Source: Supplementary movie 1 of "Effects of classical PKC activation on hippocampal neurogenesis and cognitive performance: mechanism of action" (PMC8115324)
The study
The authors give mice a plant-derived diterpene, ER272, and examine the formation of new neurons and memory. In cultured cells they test how the compound acts, including whether it affects release of growth factors from their membrane-bound precursors.

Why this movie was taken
It is the vehicle (diluent only, no ER272) condition of a live-imaging release assay. Serum-starved human HEK293T cells express TGFα with mCherry in its extracellular N-terminal part and GFP at its C-terminal end. If the outer part is cut off and released, mCherry leaves while GFP stays with the cell. The colours are not the raw fluorescence: each pixel shows the mCherry/GFP ratio on a scale running from red to blue; the text available does not say clearly which end is high. Black is background. One panel, 180 frames. The experiment lasted 180 min; the frame interval and the moment of addition are not stated, and no clock or scale bar is visible in the first and last frames.

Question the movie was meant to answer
Does the mCherry/GFP ratio change over time in cells given only vehicle, and if so, where and when?

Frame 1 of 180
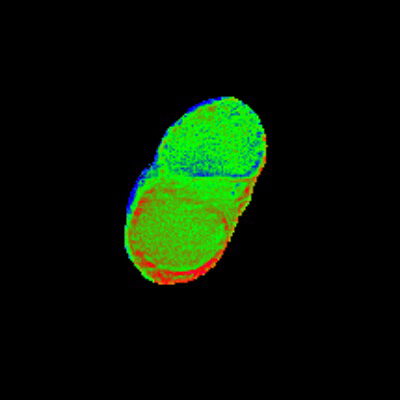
Two adjoining HEK293T cells are probably in view, pressed together along a flat contact, each carrying TGFα as a membrane-anchored precursor. Such cells normally make the precursor in the ER, pass it through the Golgi and display it at the surface. In other work, metalloproteases, chiefly ADAM17, cut it there, freeing the outer part to activate EGF receptors, and PKC signalling can speed this up. Here cleavage would release the mCherry part and leave GFP behind, lowering the cell's mCherry/GFP ratio. Serum starvation limits growth-factor stimulation, so vehicle tests basal shedding plus any drift from bleaching, new synthesis or GFP-fragment turnover. A closely related assay took one image a minute (PMC7176668), which would fit 180 frames in 180 min.

The starting ratio is already uneven. Most of both cells sits mid-scale, but the lower cell leans toward one end, most strongly in a peripheral band around a smooth oval that is probably its nucleus, while the upper cell is speckled toward the other end, especially beside the contact. The lower cell's end is probably the mCherry-rich one, because companion recordings of this assay drift toward the upper cell's end and release should only lower the ratio. The upper cell may then hold more processed or less mature reporter, though weak signal would also make its ratio noisy. Opposite extremes line opposite outer edges of the pair, which suggests channel misalignment rather than polarised shedding. Change from this baseline is the test.

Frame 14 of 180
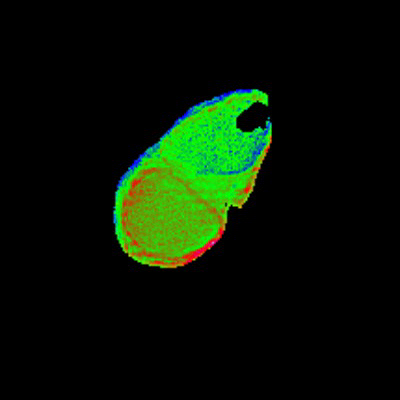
Over about 13 min, if frames are a minute apart, the cells change shape more than their TGFα ratio. The upper cell stretches into a tapered end, and the pair tilts as the lower cell's oval shifts, probably through ordinary actomyosin-driven remodelling. The upper interior keeps its ratio within frame-to-frame flicker. The lower interior edges further toward its own, probably mCherry-rich, end, which is the wrong direction for release, so neither cell shows mCherry loss. The off-scale patch on the lower cell's outer rim appears by frame 10, on the side already extreme, so motion or channel misalignment explains it better than local shedding.

From frame 11 the upper cell has a signal-free gap near its tip, larger by frame 12 and still present at frame 14. Fluorescence there probably fell below the display cutoff as the cell thinned or moved in focus; a vacuole or membrane retraction is possible, but the gap is not evidence of cleavage.

The flat line I called the contact may instead edge the upper cell's nucleus: a notch, deepening from frame 3, places the border nearer the lower oval.

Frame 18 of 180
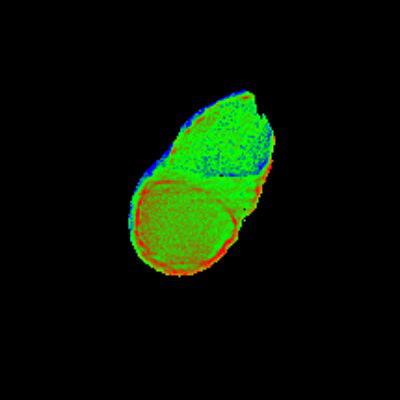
The cells are still remodelling their shape, and the TGFα reporter shows no sustained release. The upper cell regains signal at its tip: the gap opens to the outside at frame 15, then shrinks until only a nick remains at frame 18. The refilled area has the same mid-scale, speckled ratio as its surroundings, so the cell edge probably re-thickened or returned to focus, though re-spreading after a brief retraction is possible. Meanwhile the end blunts, the notch between the cells becomes shallower and the opposite flank gains a waist, consistent with shifting cortical tension and adhesion.

The lower cell's opposite edges swing to opposite extremes together at frame 17, and both ease by frame 18. Paired, reversible changes fit movement between the two channel exposures far better than cleavage, which should not reverse within a frame. Both interiors hold their earlier ratios, so basal shedding, if any, remains undetectable or balanced by precursor supply.

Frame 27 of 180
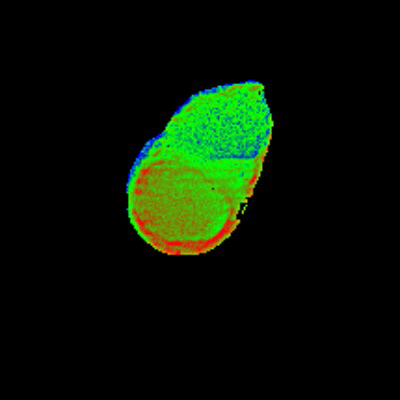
The cells mainly contract and shift, with no sustained change in TGFα ratio. Between frames 25 and 27 the lower cell's free end draws up toward its neighbour, while the upper cell's tip advances less. The pair therefore shortens and its waist sharpens, which drift of the whole field cannot fully explain. Cortical actomyosin tension or partial detachment probably drives this, though a change in focus could contribute.

The upper cell's tip gap widens, closes and reopens several times, and a patchy gap develops on the flank near the lower cell's oval. The repetition favours weak signal crossing the display cutoff over the re-spreading I allowed earlier.

At frame 27 the upper interior is more widely speckled and the lower oval leans slightly further toward its existing extreme. These small, opposite shifts coincide with movement, so they need to persist before suggesting mCherry loss. The broad band at the lower cell's end also fits displacement between channel exposures. Basal shedding remains unproven.

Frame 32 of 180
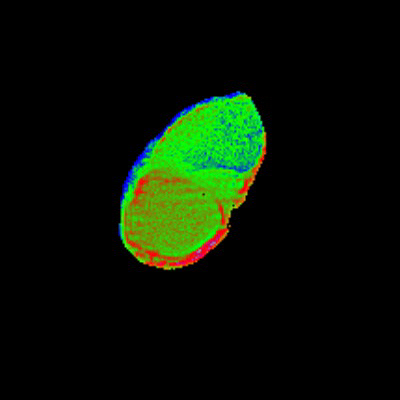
The cells change shape again without a sustained TGFα shift toward release. The waist on one flank smooths out, while on the opposite flank the patchy gap resolves into an indentation pressed against the lower cell's oval. Signal there comes and goes, so thinning cytoplasm near the display cutoff probably exaggerates a real change in cortical tension or adhesion. Both ends of the pair then move the same way, which could be cell movement or field drift.

The upper cell's speckling grows further at frame 28, its strongest so far, then recedes and is back in its usual range by frame 31. The lower oval dips toward mid-scale with it at frame 28, then settles by 31-32 slightly nearer its own, probably mCherry-rich, end than it began. A brief dip shared by both cells fits focus or exposure mismatch, and neither course suggests progressive mCherry loss.

At frame 31 the opposite outer extremes shrink together, then return, as channel displacement predicts. A band around much of the lower oval remains, including a thin arc beside the indentation, so some of it may be a real perinuclear difference, perhaps precursor in the ER or Golgi, rather than release.

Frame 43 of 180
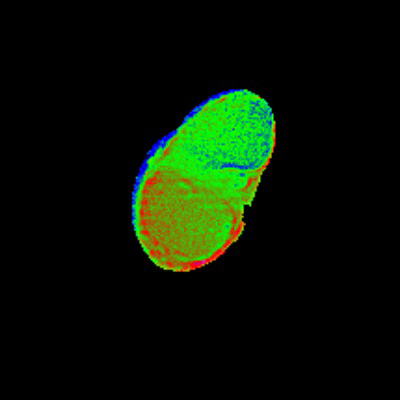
The cells keep reshaping, and the lower cell's TGFα ratio has crept slowly in the direction opposite to release. Across frames 33-43 its oval sits further toward its own, probably mCherry-rich, end than at the start, the result of a gradual rise over the first 40 or so frames. The upper interior's speckling rises and falls, peaking around frames 39-41, without a matching trend. New precursor with maturing mCherry, GFP bleaching or slow focus change could lift the lower cell's ratio; mCherry loss could not.

The upper cell's pointed end rounds into a dome between frames 39 and 43, while the waist on one flank returns and the indentation beside the lower oval persists, probably through shifting cortical tension and adhesion. Small gaps appear and close within a few frames, as weak signal would.

Both ovals, probably dimmer nuclei, tend toward opposite extremes on opposite sides, with the order reversed from the cells' outer edges. Channel displacement predicts that reversal, so much of the lower oval's band that I thought might be a real perinuclear difference is probably optical.

A few small spots of distinct ratio lie between the ovals from frame 39 to 43. They could be endosomes or Golgi carriers holding processed TGFα, but local noise is also possible.

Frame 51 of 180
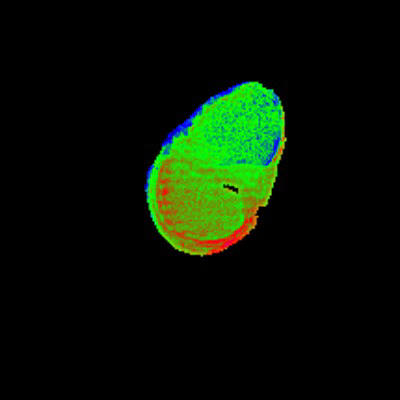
The TGFα reporter still shows no lasting release. Both cells swing toward the same end of the ratio scale at frame 44, when the upper cell's speckling fades and the lower oval deepens, then both return by frame 46. Shedding cannot reverse that fast, so a brief focus or exposure mismatch between channels is more likely. By frame 51 the lower oval sits slightly nearer mid-scale, within the earlier flicker.

At frame 48 the lower oval's band follows its upper border and opposite flanks. Simple channel displacement cannot make such a rim, so my last note dismissed a perinuclear difference too readily; ER or nuclear-envelope precursor is possible, as is unequal channel focus.

The pair shortens, lengthens and shortens again, while the upper end tapers and the waist smooths, probably through cortical tension. Brief gaps open along both ovals' borders, ending in a slit at frame 51. Thin, weakly labelled cytoplasm best explains them, though a vacuole is possible.

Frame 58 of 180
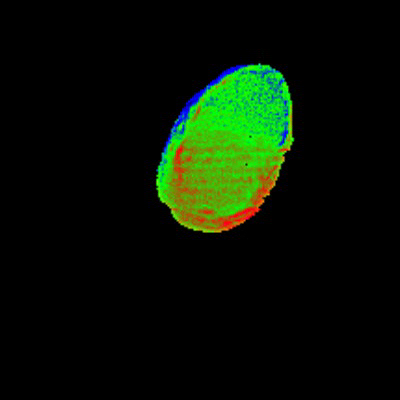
The cells round into a smoother, more compact pair, and the TGFα reporter again gives no clear sign of release. The waist fills between frames 53 and 58 while a small nick appears on the lower cell's flank, probably as cortical tension and adhesion redistribute. Both ends advance the same way, so migration of the pair or field drift contributes to the displacement.

The upper cell's speckling retreats from the lower cell by frames 55-56, and the straight border of its oval blurs. At frame 58 the region between the ovals leans slightly toward the lower cell's end of the scale. This outlasts the reversal at frame 44, but a nucleus shifting or leaving focus could cause it; precursor loss would need a sustained trend across the cell.

The slit by the lower oval persists through frame 53, shrinks to a dot by 55, then briefly becomes two gaps at 57. That weakens the idea of a stable vacuole and favours weak signal in thin cytoplasm.

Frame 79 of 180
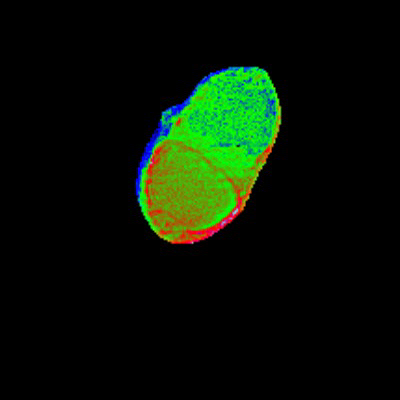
The TGFα reporter drifts and recovers rather than showing steady release. Through frames 59-69 the lower oval slips toward mid-scale while the border between the cells blurs and the upper cell's speckling is mostly held back. Stripes cross the lower cell, gaps open between the ovals and the pair shortens, while the whole pair moves off and then returns. By 75-79 the ratio, the borders and the pair's length all recover. Cells that left the focal plane and came back would do this, because blur mixes the two cells' light; released mCherry would not return so fast.

With sharper borders, the lower oval gains a nearly continuous rim, even facing its neighbour. That facing part crosses between the flanks, so it may be the membranes pressed together at the contact rather than precursor in the ER or nuclear envelope. The opposite outer extremes weaken and return together, so channel displacement probably still thickens the rim on one side.

The pair also re-elongates and regains its waist. A small hollow bleb stands out there at frames 76-77 and has become a low protrusion by frame 79, probably through renewed cortical tension. Basal shedding remains undetected.

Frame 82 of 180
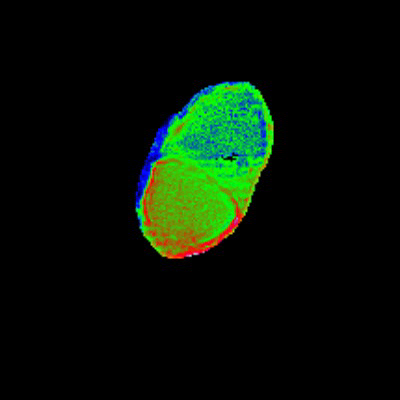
The pair rearranges its surface at the waist, while the TGFα reporter still shows no lasting release. The small protrusion there rounds and broadens by frame 81, then flattens into the flank at frame 82, leaving it almost straight. A bleb being pulled back by reassembled cortical actomyosin would fit, though the frames cannot exclude a ruffle or tilting edge. The pair keeps its length, and both ends shift together, mostly between frames 79 and 80, so drift explains that displacement better than contraction.

The gap at the upper oval's flat border is a dot at frame 79, closes at 80, opens wide at 81 and narrows at 82, again favouring weak signal over a vacuole.

The upper cell's speckling thickens sharply at frame 82, and the lower oval slips slightly the same way, toward the probably mCherry-poor end. A single-frame swing shared by both cells is the reverse of frame 44's and fits focus or exposure mismatch better than cleavage. The lower oval's rim facing its neighbour breaks at frame 80 and stays fainter than at 79, so its continuity depends partly on focus.

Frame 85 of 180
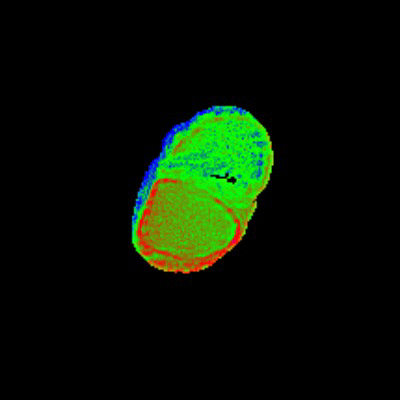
The upper cell draws in and rounds up, while the TGFα reporter still shows no lasting release. Its tapered end becomes a dome by frame 84 and moves toward the lower cell faster than the lower cell's free end moves away, so the pair shortens by about 7%; drift of the whole field accounts for only the shared part. The waist re-forms as notches on both flanks between frames 83 and 84. Cortical actomyosin tension probably drives this, with adhesion keeping the cells joined, though tilting or defocus could contribute.

The upper cell's thickened speckling at frame 82 was transient: it thins at frame 83, rises a little at 84 and is sparse by frame 85. The lower oval also swings back at 83, then stays in its usual range, so the dip was shared by both cells and is not a trend in mCherry.

The lower oval's rim sharpens along its free-end border, again favouring a perinuclear difference. The upper oval's gap travels with the cell through all four frames, widest at 84; a persistent dim structure, even a vacuole, is therefore more plausible than I allowed.

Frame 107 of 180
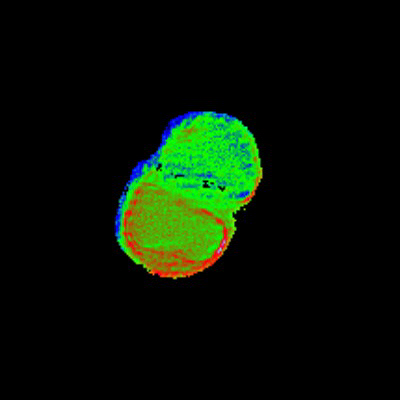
The pair pinches and relaxes repeatedly at its waist and throws out short-lived protrusions, while the TGFα reporter still shows no progressive release. A spike projects from the upper cell's flank at frame 87 and is replaced by a shoulder above a deepened waist at 88. A small hollow ring sits in the waist at 91-95, best at 91 and 93. Blebs or ruffles folding into the waist would fit, though a vesicle is possible. A step forms on one flank by frame 96, fills to an almost straight edge at 100, and by 107 both flanks are notched and the upper cell is rounder. Between 103 and 107 the upper cell's outer flank draws in more than the lower cell shifts, so drift is not the whole cause. Fluctuating cortical tension working against cell adhesion probably is; a waist that relaxes argues against a division furrow.

The gaps by the upper oval vanish at frames 92 and 100, when the flanks are smoother, and spread along the border at 107. That weakens the vacuole I favoured at frame 85; cytoplasm thinning as the waist tightens fits better, though focus could contribute.

The upper cell's speckling thickens at 103 and recedes by 107, and the lower oval keeps its ratio, so any basal shedding remains undetected.

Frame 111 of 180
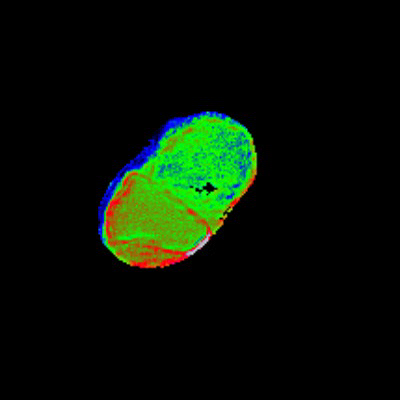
The lower cell swings sideways around its neighbour while the waist fills. Its outer flank moves out step by step across all five frames, several times as far as the upper cell shifts, so drift cannot account for it. One flank's notch bridges at frame 110 with broken, weak signal, and the other fills at 111 with a faint band at the scale's extreme. This probably reflects relaxing cortical tension, with thin membrane or cytoplasm spreading into the cleft, though tilting could contribute.

The scattered gaps by the upper oval merge into one by frame 110, and it enlarges at 111 even as the waist relaxes. That contradicts my last note's link between gaps and a tightening waist; a locally dim structure, possibly a vacuole, remains open.

TGFα still shows no lasting release, as both interiors stay within flicker. At 111 the opposite edges reach opposite extremes together, including an off-scale patch by the lower oval, as channel displacement predicts. The clearer line along the oval's side facing its neighbour at 109-110 runs from one flank to the other, so membranes pressed together at the contact are at least as likely as a perinuclear difference.

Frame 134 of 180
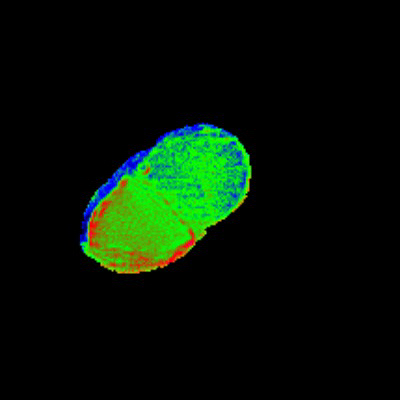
The waist now holds a small round compartment, and both cells' ratios dip together near the end without a drift before it. Beside the lower oval's corner, a pale lobe at frame 113 becomes a distinct sphere by 117-119, gains a rim of different ratio by 126, and is a smaller crescent-edged body at 134. Hollow rings lay in this waist before, at 91-95, so a bleb folded into the cleft fits at least as well as a macropinosome. The crescent lies on the side where the pair's outer edge reaches the same extreme, so channel displacement of a bright body may create it rather than TGFα concentrated in a rim.

The lower oval keeps its ratio within flicker to frame 132, then moves toward mid-scale at 133-134, most clearly on the side facing its neighbour. The upper cell's speckling thickens at the same moment and in the same direction, toward the probably mCherry-poor end. A sudden shift shared by both cells resembles frame 82 and suggests focus or exposure mismatch; basal shedding would need it to persist.

The upper oval's gap enlarges to frame 114, turns upright and stays large to 117, then shrinks and is gone by 133-134, so no stable vacuole is shown. The lower cell keeps swinging outward, well beyond its neighbour's displacement.

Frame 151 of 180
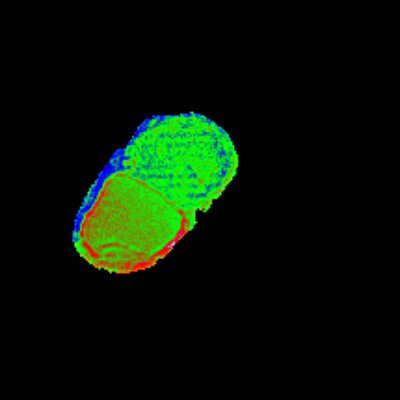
The TGFα reporter reverses the dip shared by both cells. By frames 137-140 the lower oval returns to its earlier side of mid-scale and largely stays there through 151, so the dip was probably focus or local signal rather than basal shedding. The upper cell recovers with it, its speckling becoming sparse at 137-140, then thickens again to its usual range from 141, with stripes clearer from 143. It shows no progressive change, so vehicle-treated cells still give no sustained mCherry loss.

The waist compartment persists, travelling with the cells. It shows a one-sided crescent through 145, a fuller ring at 148 and a less distinct outline beside the cell edge at 151. Its durability favours a vesicle or a stable membrane fold over noise; opening to the outside is possible but not shown. A second small spot in the upper cell, clear at 145-148 and faint by 151, could be an endosome.

The upper cell shifts farther than the lower, turning the pair, while both flanks notch, probably through cortical tension. An arc sharpens near the lower cell's free end, perhaps folded membrane.

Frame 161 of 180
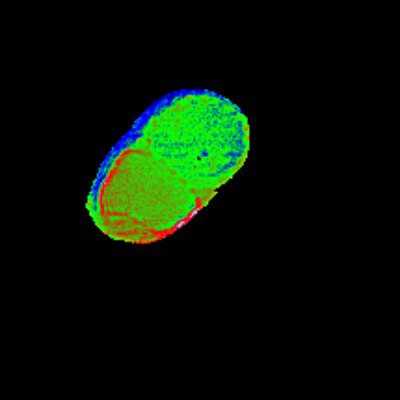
The pair smooths its waist and moves mostly as one unit, while the TGFα reporter still shows no lasting release. Both ends advance the same way, so migration or field drift explains most of the displacement. One flank notches at frame 159 and fills by 161, probably as cortical tension relaxes. The opposite outer extremes thicken together at that point, as channel displacement predicts.

The upper cell's speckling recedes beside its neighbour at 161, and the lower oval becomes slightly more uniform. The border between them fades at the same time, as it did during the earlier blurring, so focus is likelier than mCherry loss.

The waist compartment opens beside a dark slit at 154, nearly disappears at 156, forms a crescent again at 158-159 and fades at 161. That weakens my case for a closed vesicle; a membrane fold in the cleft fits at least as well.

The upper cell's second spot persists better, as neighbouring dots of opposite ratio with pinholes at 159 and 161. The dots lie in the same order as the extremes on the pair's outer edges, so one bright body seen displaced between channels explains them better than two differently processed contents. A vesicle or endosome cluster is plausible.

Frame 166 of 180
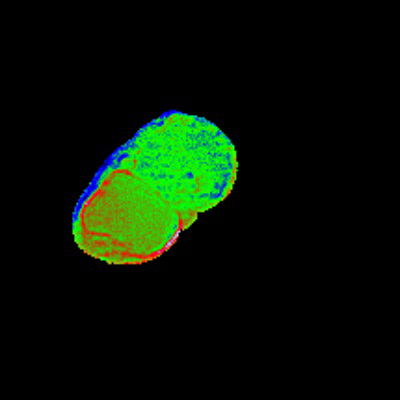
The upper cell changes shape while the pair moves as one unit, and the TGFα reporter still shows no lasting release. A notch on one flank at frames 162-163 flattens by 164, and the upper cell's rounded end takes on a corner that persists. On the other flank, a small lobe stays in the cleft as its neighbour's edge draws in. Redistributed cortical tension probably explains both, the lobe being a bleb or thin membrane fold. Both ends shift almost equally, so migration or drift accounts for the displacement.

The lower oval's border facing its neighbour sharpens at 162-163, fades at 164, returns at 165 and fades again, so focus affects its visibility. When sharp, it joins the arc near the cell's free end; that arc is therefore probably nuclear or ER boundary rather than the folded membrane I suggested.

The upper cell's pinhole disappears from 164 while nearby spots remain, weakening the vacuole idea. Its speckling thins after 162 within earlier swings.

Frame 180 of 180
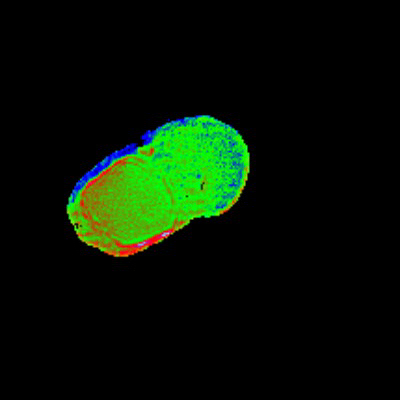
The pair turns as its two ends move in opposite directions, so field drift cannot explain it. One flank notches and smooths before splitting into a cleft at 178-180, while the opposite lobe flattens. Uneven cortical tension and adhesion probably drive this. The waist compartment's crescent ends at the base of the cleft and, by about frame 176, joins the lower cell's rim as a hook, which favours a membrane fold over the closed vesicle I first proposed.

The TGFα reporter ends without clear release. The lower oval moves slightly toward mid-scale beside its neighbour, and the upper cell's speckling retreats toward its free end. These are opposite directions on the scale, so they do not suggest shared mCherry loss; a larger lower-oval dip at frames 133-134 reversed. The oval's border facing its neighbour sharpens at 178-180. It could be a nuclear or ER boundary, or the two cells' membranes pressed together at the contact.

The upper cell's pinholes return, so a small vacuole remains possible. Over the whole movie, vehicle produces fluctuations but no sustained ratio change, although slow shedding balanced by new precursor would look the same.

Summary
HEK293T cells carry TGFα as a membrane-anchored precursor. In other work, surface metalloproteases, chiefly ADAM17, cut it and free the outer part to activate EGF receptors. Here that cut would release mCherry and leave GFP behind. Times assume one frame per minute, the interval of a closely related assay (PMC7176668).

Two joined cells, or possibly one binucleate cell, stay together for about 180 min. The upper cell tapers, rounds and re-elongates, and the waist repeatedly notches and fills, probably through shifting cortical tension and adhesion. From about 107 min the lower cell swings sideways, and by 180 min the pair has visibly turned. Hollow blebs or folds form at the waist at 76-77 and 91-95 min; another, from about 113-119 min, lasts to the end and finishes beside a cleft.

The reporter ratio fluctuates throughout. The lower cell creeps toward its own, probably mCherry-rich, end over the first 40 or so minutes, slips back while the cells blur at 59-69 min, recovers, and loses most of the rise by the end. The upper cell's speckling comes and goes. Neither cell shows sustained mCherry loss.

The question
This movie answers largely: this vehicle-treated pair shows no sustained, cell-wide fall in ratio. On a scale from -1 to 1, the pair's mean interior position is 0.11 in both the first and last ten frames. Swings at frames 44, 82 and 133-135 affect both cells at once and reverse within a few frames, which suggests focus or exposure mismatch. The same measurement on supplementary movie 2, whose treatment I could not confirm, falls by about 0.8, so it can detect a large change. All three companion movies shift toward the upper cell's end, which is therefore probably the mCherry-poor one. In the related assay, vehicle also left the TGFα ratio unchanged, while a PKC activator lowered it (PMC7176668).

Opposite extremes line opposite outer edges along one fixed axis even as the pair turns, so they are a channel offset that obscures the membrane, where shedding would matter most. The addition time is unknown, only one pair is shown, and slow shedding balanced by new precursor would be invisible.

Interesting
1. The two halves keep different ratios throughout. Cells may differ in precursor processing, storage or fluorophore maturation; the difference is clear, its cause uncertain. Raw channels, many cells, a metalloprotease inhibitor and an uncleavable TGFα would separate these, while a membrane dye would show whether this is one binucleate cell.

2. A line leaning toward the probably mCherry-rich end separates the lower oval from its neighbour, sharply at frames 98, 128 and 151, and runs from one waist notch to the other. It could be uncleaved precursor in the membranes at the contact, or precursor in the ER or nuclear envelope. At those times it lies roughly along the channel offset, so misalignment alone should not create it. Confidence is moderate, because focus alters it. Registered confocal stacks with membrane, ER and lamin markers would test this.

3. The waist structure lasts about an hour while the pair turns, after similar short-lived rings in the same place. It could be a membrane fold, bleb or macropinosome carrying TGFα; a fold is likeliest, with low-to-moderate confidence. Its uneven rim matches the channel offset, so its own TGFα ratio is unknown. Extracellular dextran, a membrane dye and 3D imaging would distinguish these, and myosin inhibition would test whether cortical tension drives it.

